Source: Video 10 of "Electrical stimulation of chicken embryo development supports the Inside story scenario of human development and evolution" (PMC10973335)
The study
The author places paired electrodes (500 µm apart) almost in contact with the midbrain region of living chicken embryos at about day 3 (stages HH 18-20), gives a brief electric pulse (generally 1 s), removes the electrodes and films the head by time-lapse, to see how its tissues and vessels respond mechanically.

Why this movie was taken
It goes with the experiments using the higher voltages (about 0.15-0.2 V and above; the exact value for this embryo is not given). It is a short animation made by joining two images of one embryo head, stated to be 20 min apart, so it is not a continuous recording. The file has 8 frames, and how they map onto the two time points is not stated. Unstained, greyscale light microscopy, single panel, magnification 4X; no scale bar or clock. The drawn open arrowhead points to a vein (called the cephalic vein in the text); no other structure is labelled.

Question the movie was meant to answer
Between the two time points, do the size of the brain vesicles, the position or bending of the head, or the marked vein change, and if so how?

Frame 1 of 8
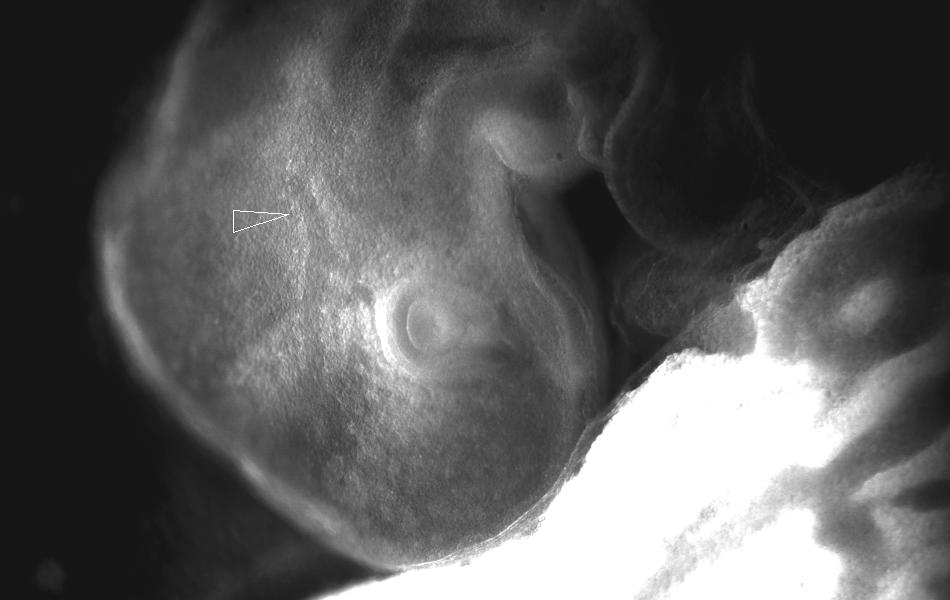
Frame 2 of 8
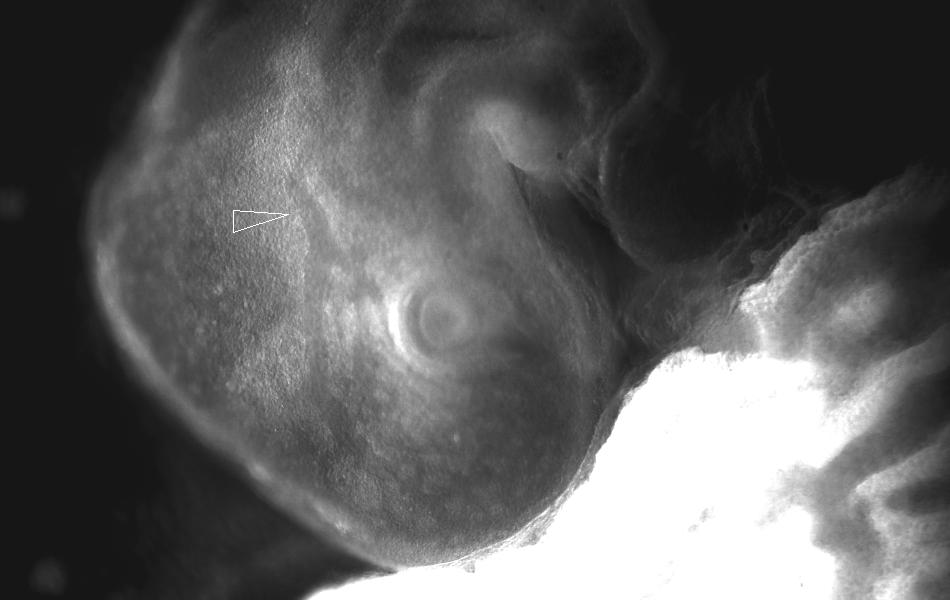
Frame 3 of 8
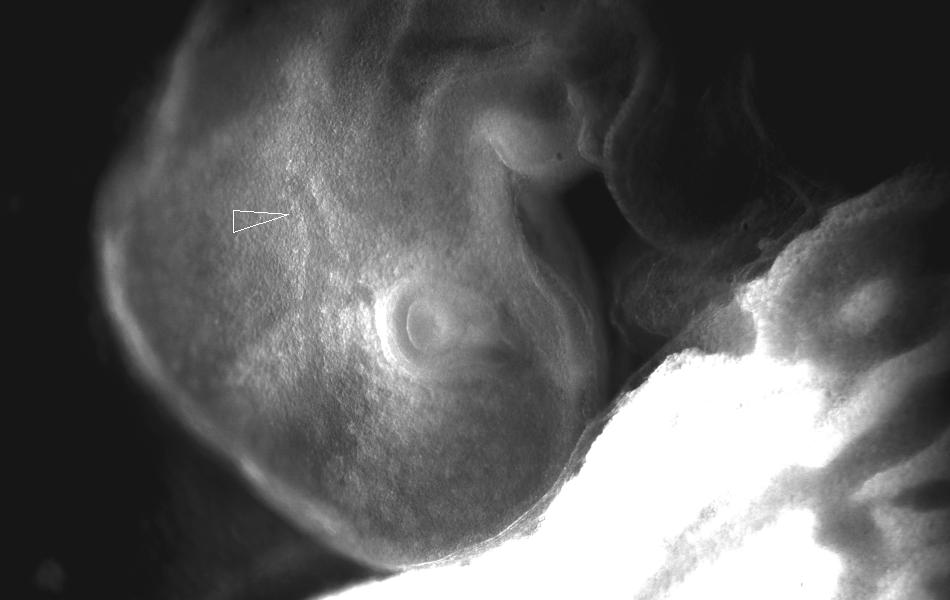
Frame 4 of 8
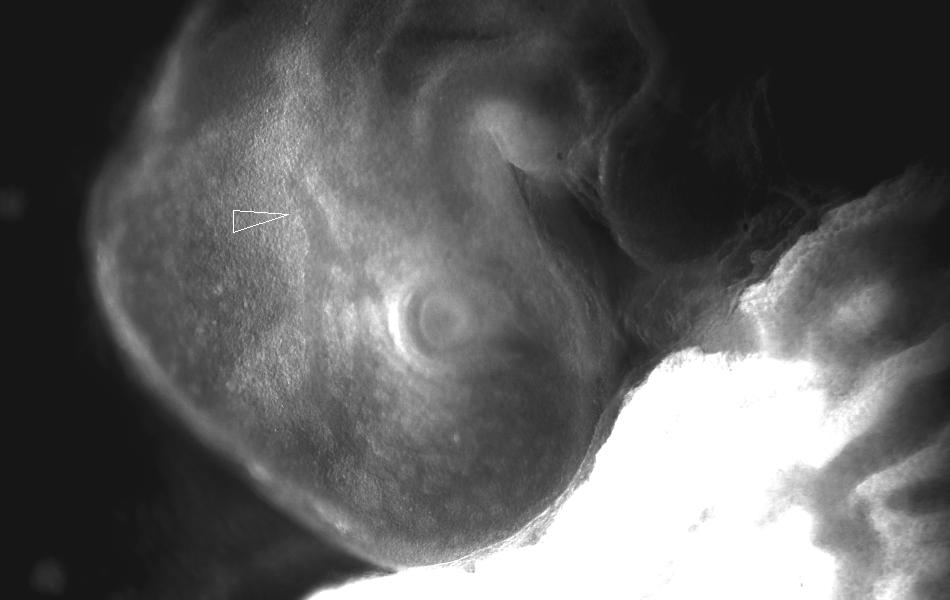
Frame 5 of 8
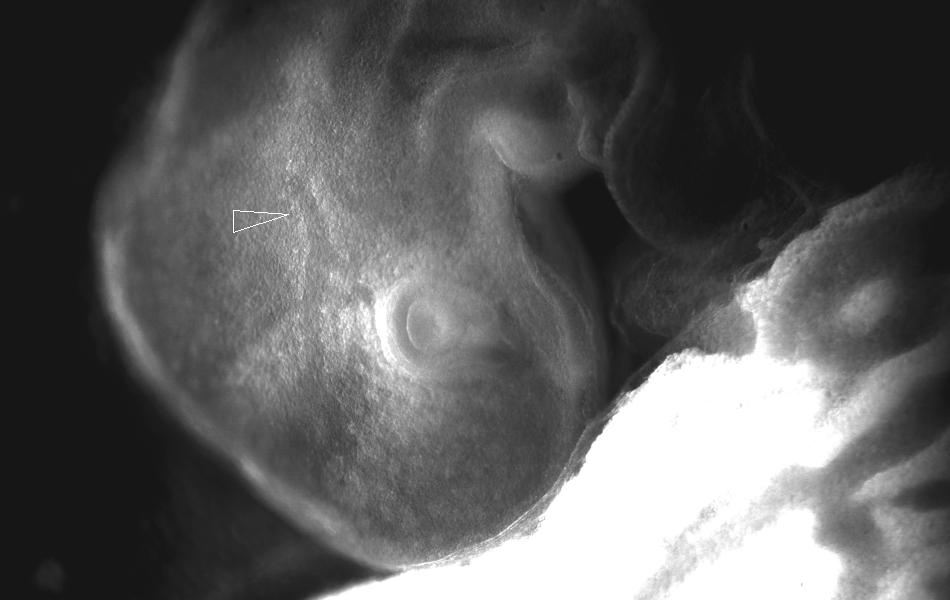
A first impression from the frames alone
The front of the head swings toward the heart while the hindbrain barely turns, and the head spreads at the same time. The frames show one displacement: forebrain, eye and face advance together toward the heart (about 2.4° by the notes), the hindbrain turns about half a degree or less, and the dorsal midbrain outline moves outward. Rigid drift would not give this difference. If the stated 20 min interval is right, this is roughly 7° per hour, and about twice that if the interval is nearer 10 min. It is inferred, not shown, that a row of vesicles with unequal wall stiffness could bend as it fills, so that one pressure change produces both the bending and the spreading.

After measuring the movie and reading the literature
Embryo head swells while tipping toward its heart
Two pictures of one electrically pulsed chick embryo show the head growing about 4% and tipping about 2 degrees toward the heart, which the source paper already reports and models; that the hindbrain stays behind while the front turns is not established by this pair (4 of 12 comparisons) and does not hold in every embryo.

No sham-electrode embryo, lumen pressure reading or 3D view was found, so cause and out-of-plane roll stay untested. The test that could be run on the first reader's sharper claim was mostly inconclusive: the forebrain turned more than the hindbrain, with an interval excluding zero, in 4 of 12 box comparisons.

What is seen is simpler. Between two images of one embryo, alternated four times, the head turns about 2.2 degrees toward the heart and enlarges about 4.3%, while the trunk turns 0.2 degrees and does not enlarge. Debris hardly moves. All 7 head regions turn the same way and enlarge, and the method recovers an imposed 2-degree, 3% change. Uniform rotation plus dilation explains most of the motion; bending terms add no clear gain. Hindbrain rotation is 0.5 degrees in one box and 1.0 to 1.4 in three others.

The images match Video 8 frames 20 and 32, so the embryo is the same. With even frames they lie about 8 minutes apart, not 20; any hourly rate is uncertain more than twofold. Over all of Video 8, after a brief backward turn, the forebrain ends 4 to 5 degrees forward and the hindbrain about 1, with forebrain growth of about 14%. A bend within this head over the longer film is plausible.

Across embryos, unequal turning appears in 2 of 4: Video 8, and unstimulated Video 19, where the head turns backward and shrinks. It is absent in Video 9's forward phase, and in Video 11 front and back end equal at about 26 degrees. Size and angle also part: Video 9's forebrain angle returns while its size stays up, and Video 11 first dilates with almost no forward turn. Yet midbrain size in Video 9 and hindbrain size in Video 11 fall as the head turns back, as the author says.

The source paper states the main result for this movie, maps it for what looks like the same embryo in Fig. 6A, and models a row of filling vesicles that bends forward. This is close to the first reader's mechanism; unequal wall stiffness was not tested. The author ascribes the drive to heart and vessels, with bleeding giving the reverse in 5 of 5. Handling alone can move heads. Setting lumen pressure in early chick brain is published, so the proposed test is feasible.

Verdict: real, already reported; the forebrain-hindbrain contrast is not established by this pair and not general.

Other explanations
1. Drift, zoom or splice: still trunk and debris. <0.02 as the cause.
2. Out-of-plane roll or focus change: focus and texture differ between the images; against it as sole cause, enlargement in all 7 head boxes and smooth progress in Video 8. Not excludable in one 2D view. Main cause 0.1; contributor 0.3, and could itself make the unequal rotation.
3. Handling recovery, warming after re-closing the chamber, or swelling in buffer: upper head and arch tissue also expand about 4%. Unstimulated heads move, though 1 of 1 seen shrinks and turns backward (Video 19; author blames dissection). No sham. 0.3 as important contributor.
4. Ordinary flexure and growth: same direction (Video 1); against it, initial backward phase in Video 8 and reversals in Videos 9 and 11. 0.1.
5. True internal bend (first reader): 4 of 12 box pairs here; Video 8 over frames 20-32 gives fore -1.32, mid -2.03, hind -1.19 deg, essentially no fore-hind difference; moderate late in Video 8; not in Video 9. 0.4 for this pair; not general.

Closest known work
PMC10973335 (opened; source, nearest): same embryo, same dilation plus forward flexure, PIV map and multi-vesicle model. Left as new: only regional angles, box-dependent in this pair, and the observation that angle and size part in Videos 9 and 11.
PMC7618325 (passages opened): raising or lowering lumen pressure inflates or collapses early chick brain; the passages read give no flexure angle and no pulse.
PMC9674774 (not opened; title and opening only): early nose morphogenesis; no claim made from it.
Searches on flexure mechanics and lumen pressure gave nothing closer.

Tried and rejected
Global drift or zoom. Quadratic bending: no clear gain over affine. 'Hindbrain turns about half a degree or less': holds in 1 of 4 boxes (-0.48; others -1.00 to -1.40). Narrow errors of a check replaced by block bootstrap. Rate of 7 deg/h: not accepted as fixed; about 17 deg/h if the interval is 8 min (inference). Tracking uncertainty in other movies: step size and box change rotations by about 1-2 deg (up to about 3 in Video 9's upper box at the end, -1.6 to -4.9) and scale by up to about 4%. Unequal wall stiffness: not tested.

